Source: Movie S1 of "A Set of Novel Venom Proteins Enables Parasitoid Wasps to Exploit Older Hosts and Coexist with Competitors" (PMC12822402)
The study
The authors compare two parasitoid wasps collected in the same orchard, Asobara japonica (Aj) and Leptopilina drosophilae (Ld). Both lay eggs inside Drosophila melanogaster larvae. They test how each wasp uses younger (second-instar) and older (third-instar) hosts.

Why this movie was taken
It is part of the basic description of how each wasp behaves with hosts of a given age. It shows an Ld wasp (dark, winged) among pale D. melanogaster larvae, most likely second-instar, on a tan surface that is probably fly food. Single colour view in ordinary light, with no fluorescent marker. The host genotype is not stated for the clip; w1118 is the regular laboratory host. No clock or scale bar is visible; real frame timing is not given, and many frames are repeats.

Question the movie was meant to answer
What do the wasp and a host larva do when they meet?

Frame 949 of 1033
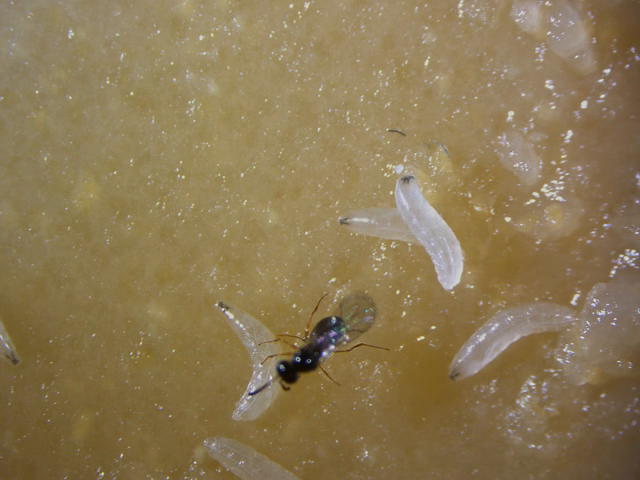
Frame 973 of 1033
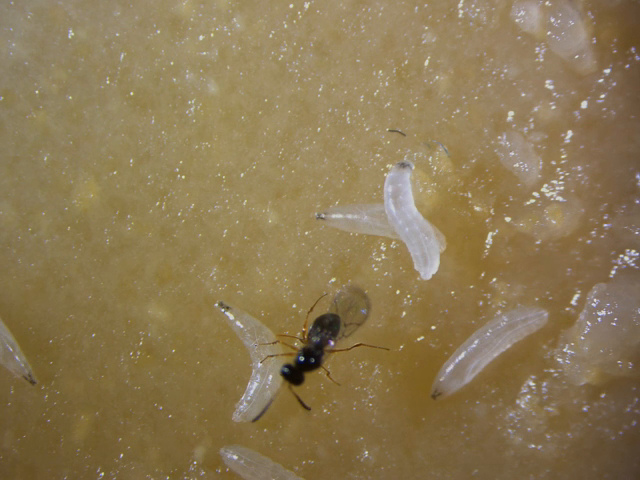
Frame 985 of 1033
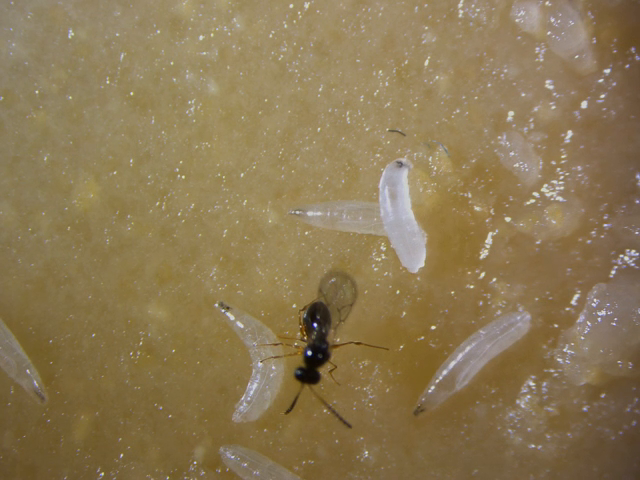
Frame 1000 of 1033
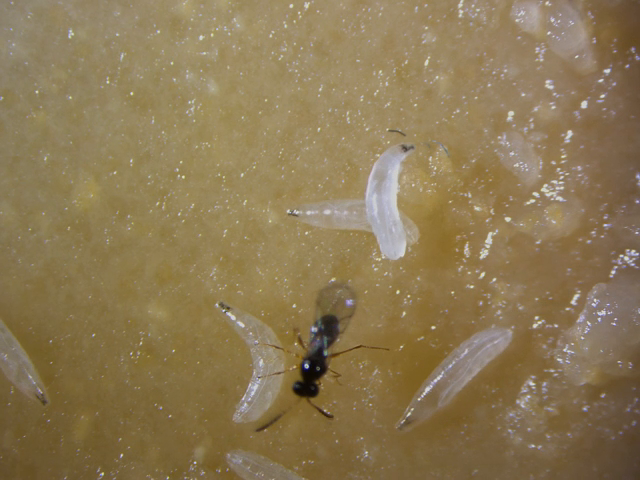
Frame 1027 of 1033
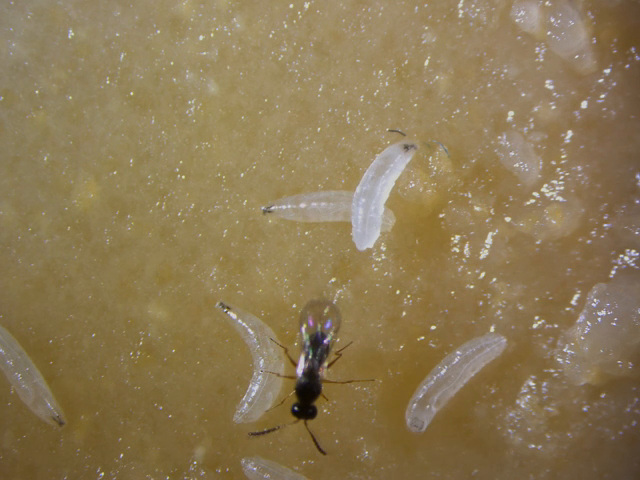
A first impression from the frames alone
Host becomes still while still attached and stays still after the link is gone. Seen: the host casts its head and shifts through about frame 727, is quieter by 856, and keeps almost the same bowed outline from about 915 to 1033. This continues after the wasp pivots (973-1000), when the thin strand to the flank is no longer distinct. Neighbours keep crawling and bending in the same frames. Inference: mechanical restraint alone should end with release, so a brief venom- or sting-induced drop in activity is plausible. The wasp's feet still touch or adjoin the host, and the post-release record is only about 35-40 frames, so a freezing response or chance pause remains possible.

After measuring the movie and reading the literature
Fly larva quiets during wasp egg-laying
In one clip, one fly larva held by an egg-laying wasp stops swinging its head and stays in place, though not motionless, to the end; a related wasp is already reported to cause brief paralysis, but this clip cannot show the cause.

What could not be tested comes first. No sham prick, held-only larva, venom injection, replicate or recovery is on film, so the cause cannot be decided. The whole case is one host in one clip.

A dark Leptopilina drosophilae wasp holds one small Drosophila larva. The other three clips match the remaining movie legends, which supports this being Movie S1, egg-laying in a second-instar host.

Until about frame 860 the larva repeatedly draws its head back and thrusts it out; the last brief head burst ends near 905. The head-region centroid ranged 6-11 px in sampled earlier 128-frame windows and about 2.5 px in the last. A fixed speck moved 0.1 px, repeated frames are too few to matter, and 3 of 3 watched neighbours keep moving. The end of head swinging is therefore real.

The stronger wording fails. Anterior flow falls to 0.39 px per 32 frames at 921-953 but climbs to 1.43 px at 985-1017, within its earlier range. Hook motion and image difference also rise slightly at the end. Moving glints explain some of this, but the larva stays in place rather than lying motionless. It is not clearly released either: the abdomen swings away near 979-983, yet feet rest on the larva to the last frame, and the supposed strand cannot be separated from a leg.

A partial drop in movement linked to the sting is the best account, at about 50%. The posture of the wasp did not stop head swings earlier, and the head stays in place after the abdomen leaves. Other clips are mixed. One of three shows quiet after the wasp departs (Asobara japonica, older host). In another, a young host held by Asobara keeps moving; in the third, an older host crawls off after a failed Leptopilina attack. One larva not seen touched by the wasp lies still for 1,100 frames. It may have been stung earlier or be dead, but stillness alone does not identify a sting. Restraint, freezing and a spontaneous pause remain open.

The source paper does not report this in the text passages, Figure 1 or supplementary legends checked. The general effect is in print: Leptopilina heterotoma and Asobara tabida are stated to cause transient paralysis at egg-laying, as do several Asobara venoms. Only the species and one uncontrolled time course are left as new, so interest is low.

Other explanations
1. Restraint by legs or ovipositor, about 20%. For: tarsi are on the host to 1033, and slow motion rises after the pivot. Against: the same posture did not stop head swings through about 860.
2. Freezing, fatigue or a touch-induced pause, about 15%. For: the strokes wane over time and the record is short. Against: 3 of 3 watched neighbours keep moving, though none was touched by the wasp in that window, so they do not test it.
3. Spontaneous pause, about 15%. For: in s003, 1 larva not seen touched in the clip shows no detectable motion for 1,100 frames (hook range 0.2 px or less per 140 frames; body difference 0.29 against 0.26 background). It may have been stung before filming or be dead. Against: 3 of 3 neighbours in the main clip move.
4. Video artefact, under 1%.

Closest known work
Nearest, PMC5524358 (opened, passages): L. heterotoma and A. tabida induce transient paralysis of D. melanogaster larvae at oviposition. Same: genus, host, timing. Left as new: only the species (L. drosophilae) and one partial time course; the primary papers it cites were not read and may describe that course.
PMC7828074 (opened): temporary paralysis by Asobara citri, persimilis and tabida (A. persimilis onset 1-2 s, recovery 60-90 s); A. japonica venom alone is lethal or permanently paralysing. Different family.
PMC3808285 (opened, passages): L. boulardi attack, rolling and writhing; completely motionless larvae excluded.
PMC4605743 (opened, passages): cites the L. heterotoma ovipositor clip that grips escaping larvae, which fits the restraint rival.
PMC8446075 (not opened; abstract): L. boulardi provokes host escape.

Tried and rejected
Adaptive tracker: gave hook SD 0.04-0.07 px but rounds away slow drift; replaced by a fixed template. Apparent 10-frame rhythm: came from the minimum peak spacing; the spectrum shows no such peak. Tail-region difference: contaminated by antennae. N2 hook and background points bg2 and bg3: latched onto wrong or overrun features and discarded. N1, N3 and N5 tracks have low scores (0.3-0.53), so neighbour movement rests mainly on the images in a check. Frames were not converted to seconds.

